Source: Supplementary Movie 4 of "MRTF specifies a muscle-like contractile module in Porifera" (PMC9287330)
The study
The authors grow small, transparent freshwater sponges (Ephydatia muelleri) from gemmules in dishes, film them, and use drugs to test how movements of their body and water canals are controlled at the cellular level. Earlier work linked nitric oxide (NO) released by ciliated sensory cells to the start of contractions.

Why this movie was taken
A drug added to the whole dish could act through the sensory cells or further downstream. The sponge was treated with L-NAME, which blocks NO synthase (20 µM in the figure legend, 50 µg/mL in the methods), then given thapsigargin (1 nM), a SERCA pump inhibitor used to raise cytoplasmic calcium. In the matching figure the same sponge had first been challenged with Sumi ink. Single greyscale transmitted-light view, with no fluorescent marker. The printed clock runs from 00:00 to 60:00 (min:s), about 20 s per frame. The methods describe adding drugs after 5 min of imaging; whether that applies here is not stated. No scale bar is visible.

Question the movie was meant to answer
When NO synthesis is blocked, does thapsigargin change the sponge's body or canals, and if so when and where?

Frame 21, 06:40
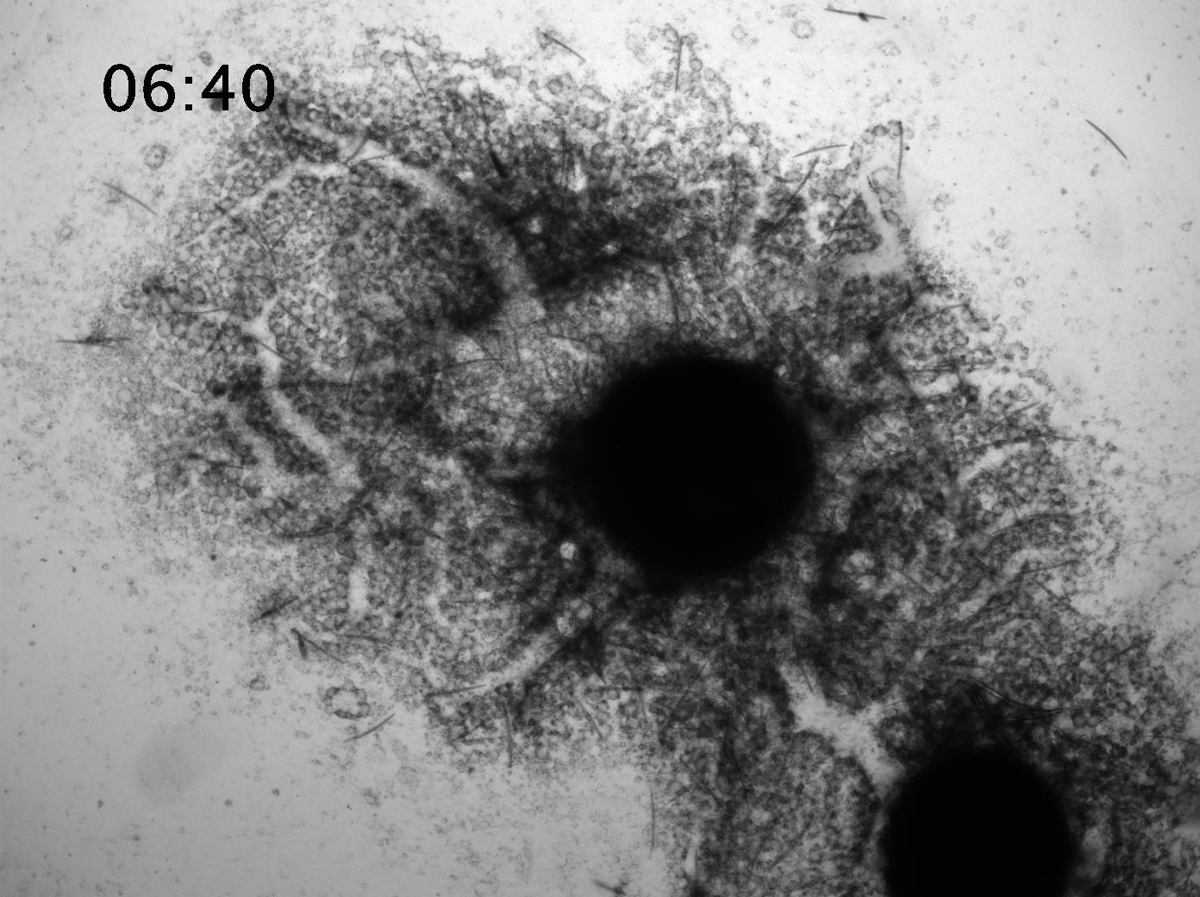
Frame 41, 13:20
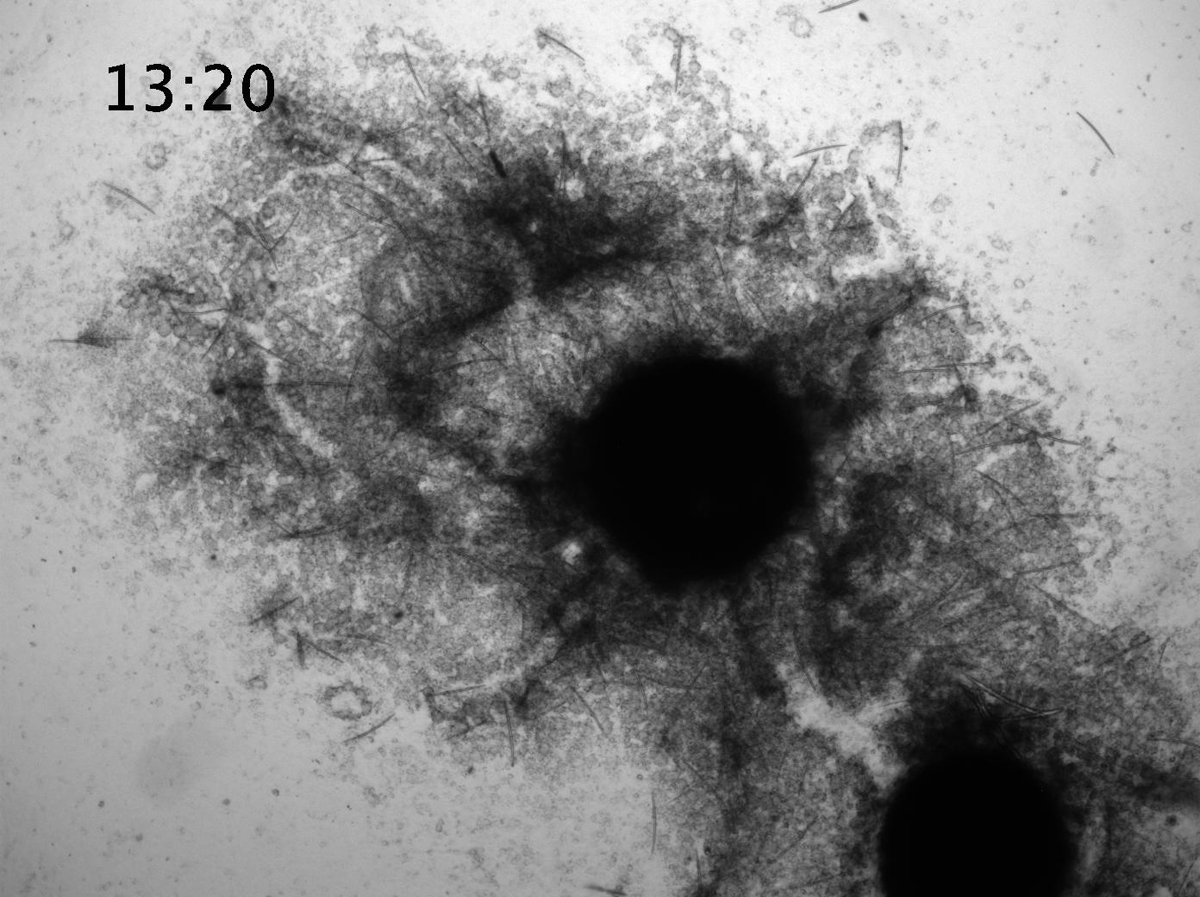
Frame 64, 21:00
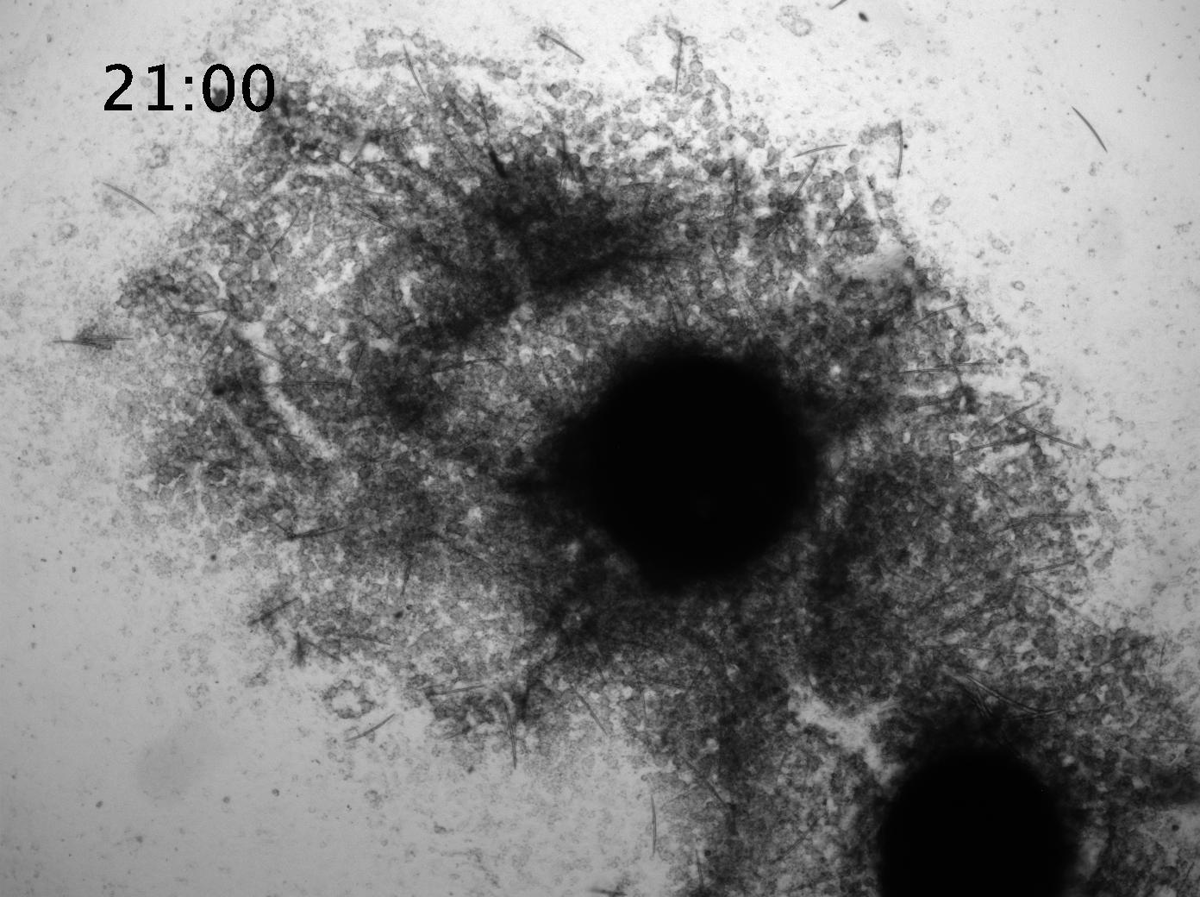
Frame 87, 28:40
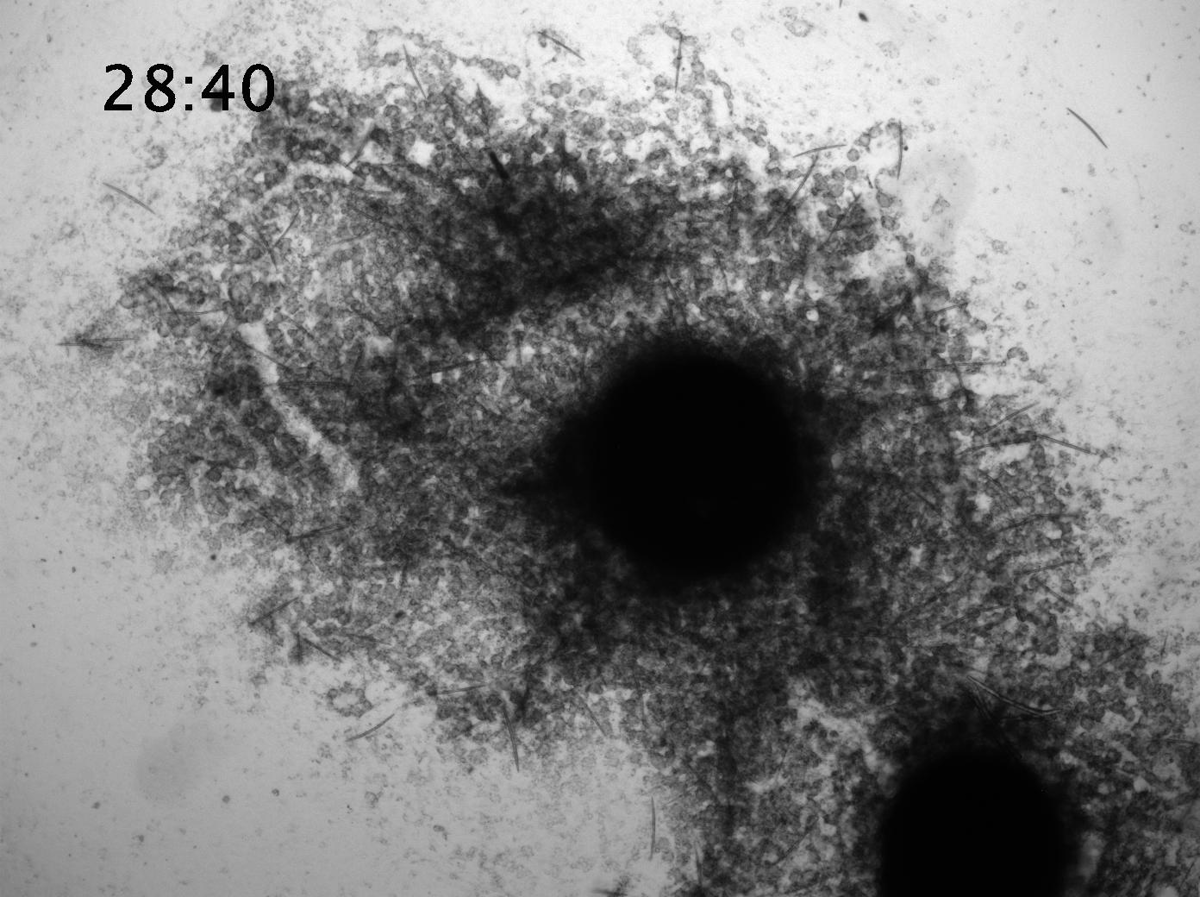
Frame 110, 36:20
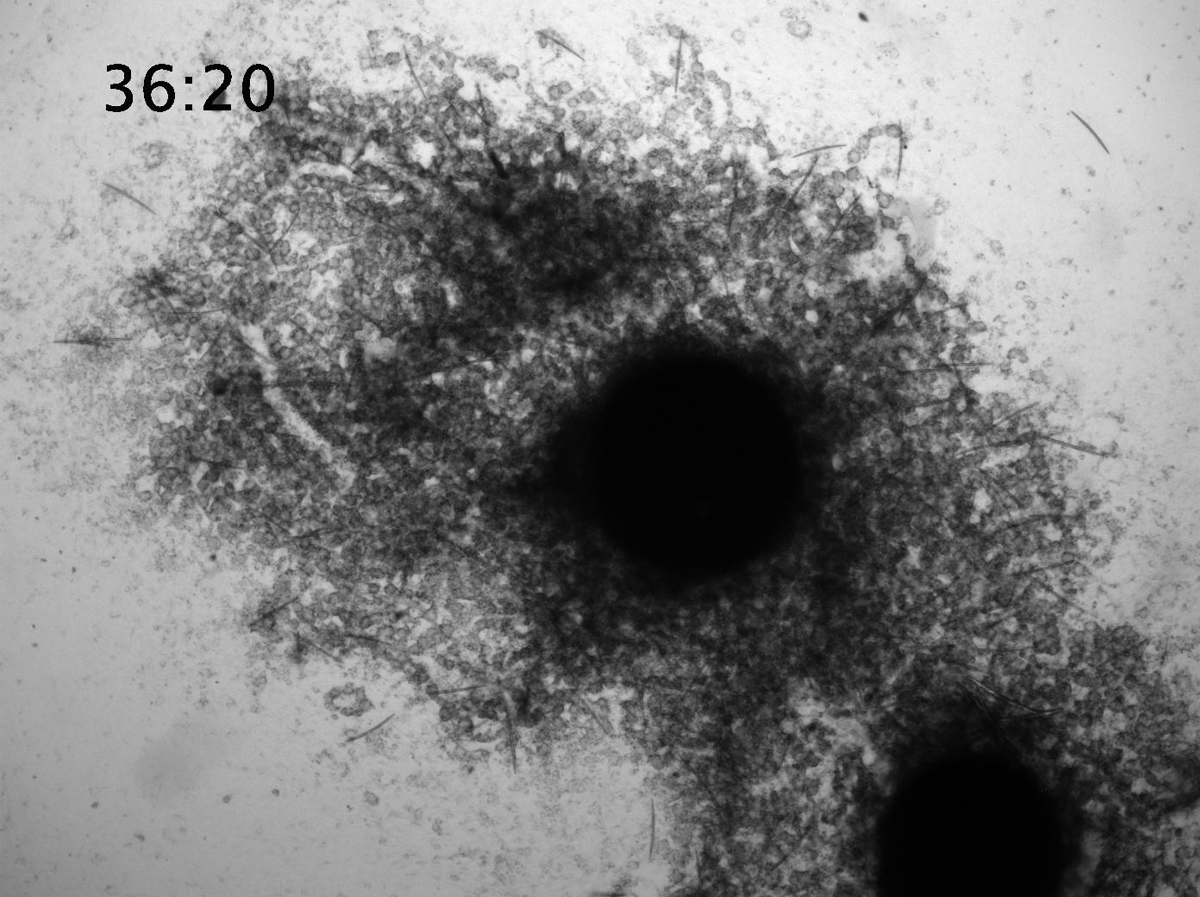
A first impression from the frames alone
Canals fill in two different ways: first with closure of small spaces, later without it. Seen: from 04:00 to 06:40 the flank canal widens while most small openings beside the gemmule shrink. From about 37:00 to 43:40 and 51:00 to 60:00 canals fill again, while the pale gaps show no general loss of area. The same canal network may thus be inflated by squeezing the incurrent side, or by relaxing canal walls while flagella keep pumping. The late filling also does not lead to a squeeze before the movie ends, so inflation need not commit the animal to contraction.

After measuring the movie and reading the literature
Sponge canals reopen after the drug-triggered squeeze
After a calcium-raising drug made one small sponge squeeze, most of its measured canals later widened again while the pale gaps between chambers largely recovered, which looks more like ordinary recovery than a second kind of inflation.

What cannot be tested comes first: no flow, tissue label or volume was recorded, so no statement about wall relaxation or pumping can be checked, and my canal-masked gap measure failed to run. All counts are from one sponge.

A sponge 'sneeze' squeezes the incurrent side, fills the excurrent canals, then narrows them. The first reader proposed two routes of filling: one with a squeeze, one without.

The first filling is real. From about 05:00, 6 of 8 canal positions widen (one within noise), 2 of 8 narrow, and large pale gaps fall in 5 of 5 regions by about 50-90%. This is the paper's phase I (16). The dish is steady after a jump at frame 7 (4).

The late filling is partly real. From 36 to 43:40 it is not general: 3 of 8 positions widen and 5 of 8 narrow, while gaps rise in 5 of 5. The biggest canal step hides in the 44:00-50:40 lighting change, where the image saturates (3). From 51 to 60 min 7 of 8 positions widen. Large-gap area then rises in 3 of 5 regions and falls in 2; all-size pale area falls in 4 of 5, by 1-13%. So 'no general loss' holds for large gaps but only roughly for pale area as a whole.

Recovery after the squeeze is the simplest reading, at about 70%. All 4 positions clearly squeezed earlier widen again, and large gaps in 5 of 5 regions end above their contracted minimum. Fig. 3A and 3C plot excurrent rebound in two other treatments (20), and Ludeman and colleagues name recovery as the final stage (37). Against it, 7 of 8 positions end above their start, two flank positions by 1.3-1.4 times, and two flank positions were never shut. An early second contraction (about 17%) is therefore open, since the film stops. Nine usable minutes cannot show that filling does not commit the animal to a squeeze. Dilation without constriction is in any case reported under high ATP (33, 38).

In Movie 2, gap recovery repeats (1 of 1 measured), with mild late loss (32); I did not measure canal widths there.

A side finding: Fig. 3E's two later stills, labelled 30 and 60 min, look by eye like movie 10-15 and 25-30 min, and its excurrent peak falls at about twice the movie time (19, 24, 26). The plot may end before the refill, or one clock differs.

What is left as new is small: in one L-NAME sponge, gaps and canals recovered over the same period. A role for NO is untested.

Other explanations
1. Early start of a second contraction (about 17%). For: 7 of 8 canals widen and all-size pale area dips in 4 of 5 regions in 51-60 min. Against: the dip is 1-13%, versus 50-90% loss of large gaps in the first closure; large gaps rise in 3 of 5; change pattern unlike onset (weak). The movie ends too early.
2. A distinct inflation mode by wall relaxation with the incurrent side open (about 10%). For: overshoot at flank B and C, which were open beforehand. Against: follows a squeeze in 4 of 8 positions; pale area is not strictly preserved; no flow data.
3. Lighting or focus artefact as the whole effect (about 3%). Background before and after matches (165.7, 165.2) and widening continues in steady light; timing within 44-51 min is lost.
4. In 36-43:40, redistribution between connected canals or measuring noise: 3 wider, 5 narrower; not testable.

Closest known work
Nearest: PMC3890488 (Ludeman 2014, passages opened, 37): E. muelleri sneeze is inflation, contraction of canals, then recovery. Same stage; no L-NAME or thapsigargin.
PMC9287330 (source, passages and Fig. 3 opened): same cycle and excurrent rebound; there incurrent falls from an overshoot, here large gaps mostly rise first.
PMC11883242 (E. muelleri ATP/glutamate 2025, passages opened, 33, 38): high ATP dilates excurrent canals and prevents constriction; 20 uM constricts with slow relaxation and no expansion. So dilation without a following squeeze is already reported. Excurrent canals only. It cites Ruperti 2024, which my search did not return (34) and I have not read.
Left as new: only the detail, in one sponge, that gaps and canals recover over the same period after L-NAME plus thapsigargin.

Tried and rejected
Canal-masked gap area at three thresholds: returned no output, so canal contamination and threshold choice remain unchecked. Pixelwise correlation of change maps (21): near zero for late versus onset, but tissue had moved, so weak. Gemmule area (4): includes dark tissue, not used. Frames 133-153: saturated, not used. Figure-to-frame matching by computer: files not in sandbox (25). Movie 2 canal widths: not extracted from kymographs (32). Lower canal width in frames 70-90 is noisy; upper C baseline is noisy. My first version said four canals narrow in 36-43:40 (it is five of eight) and placed the late pale-area dip only in the last 4 min (over 51-60 min it is 4 of 5 regions).

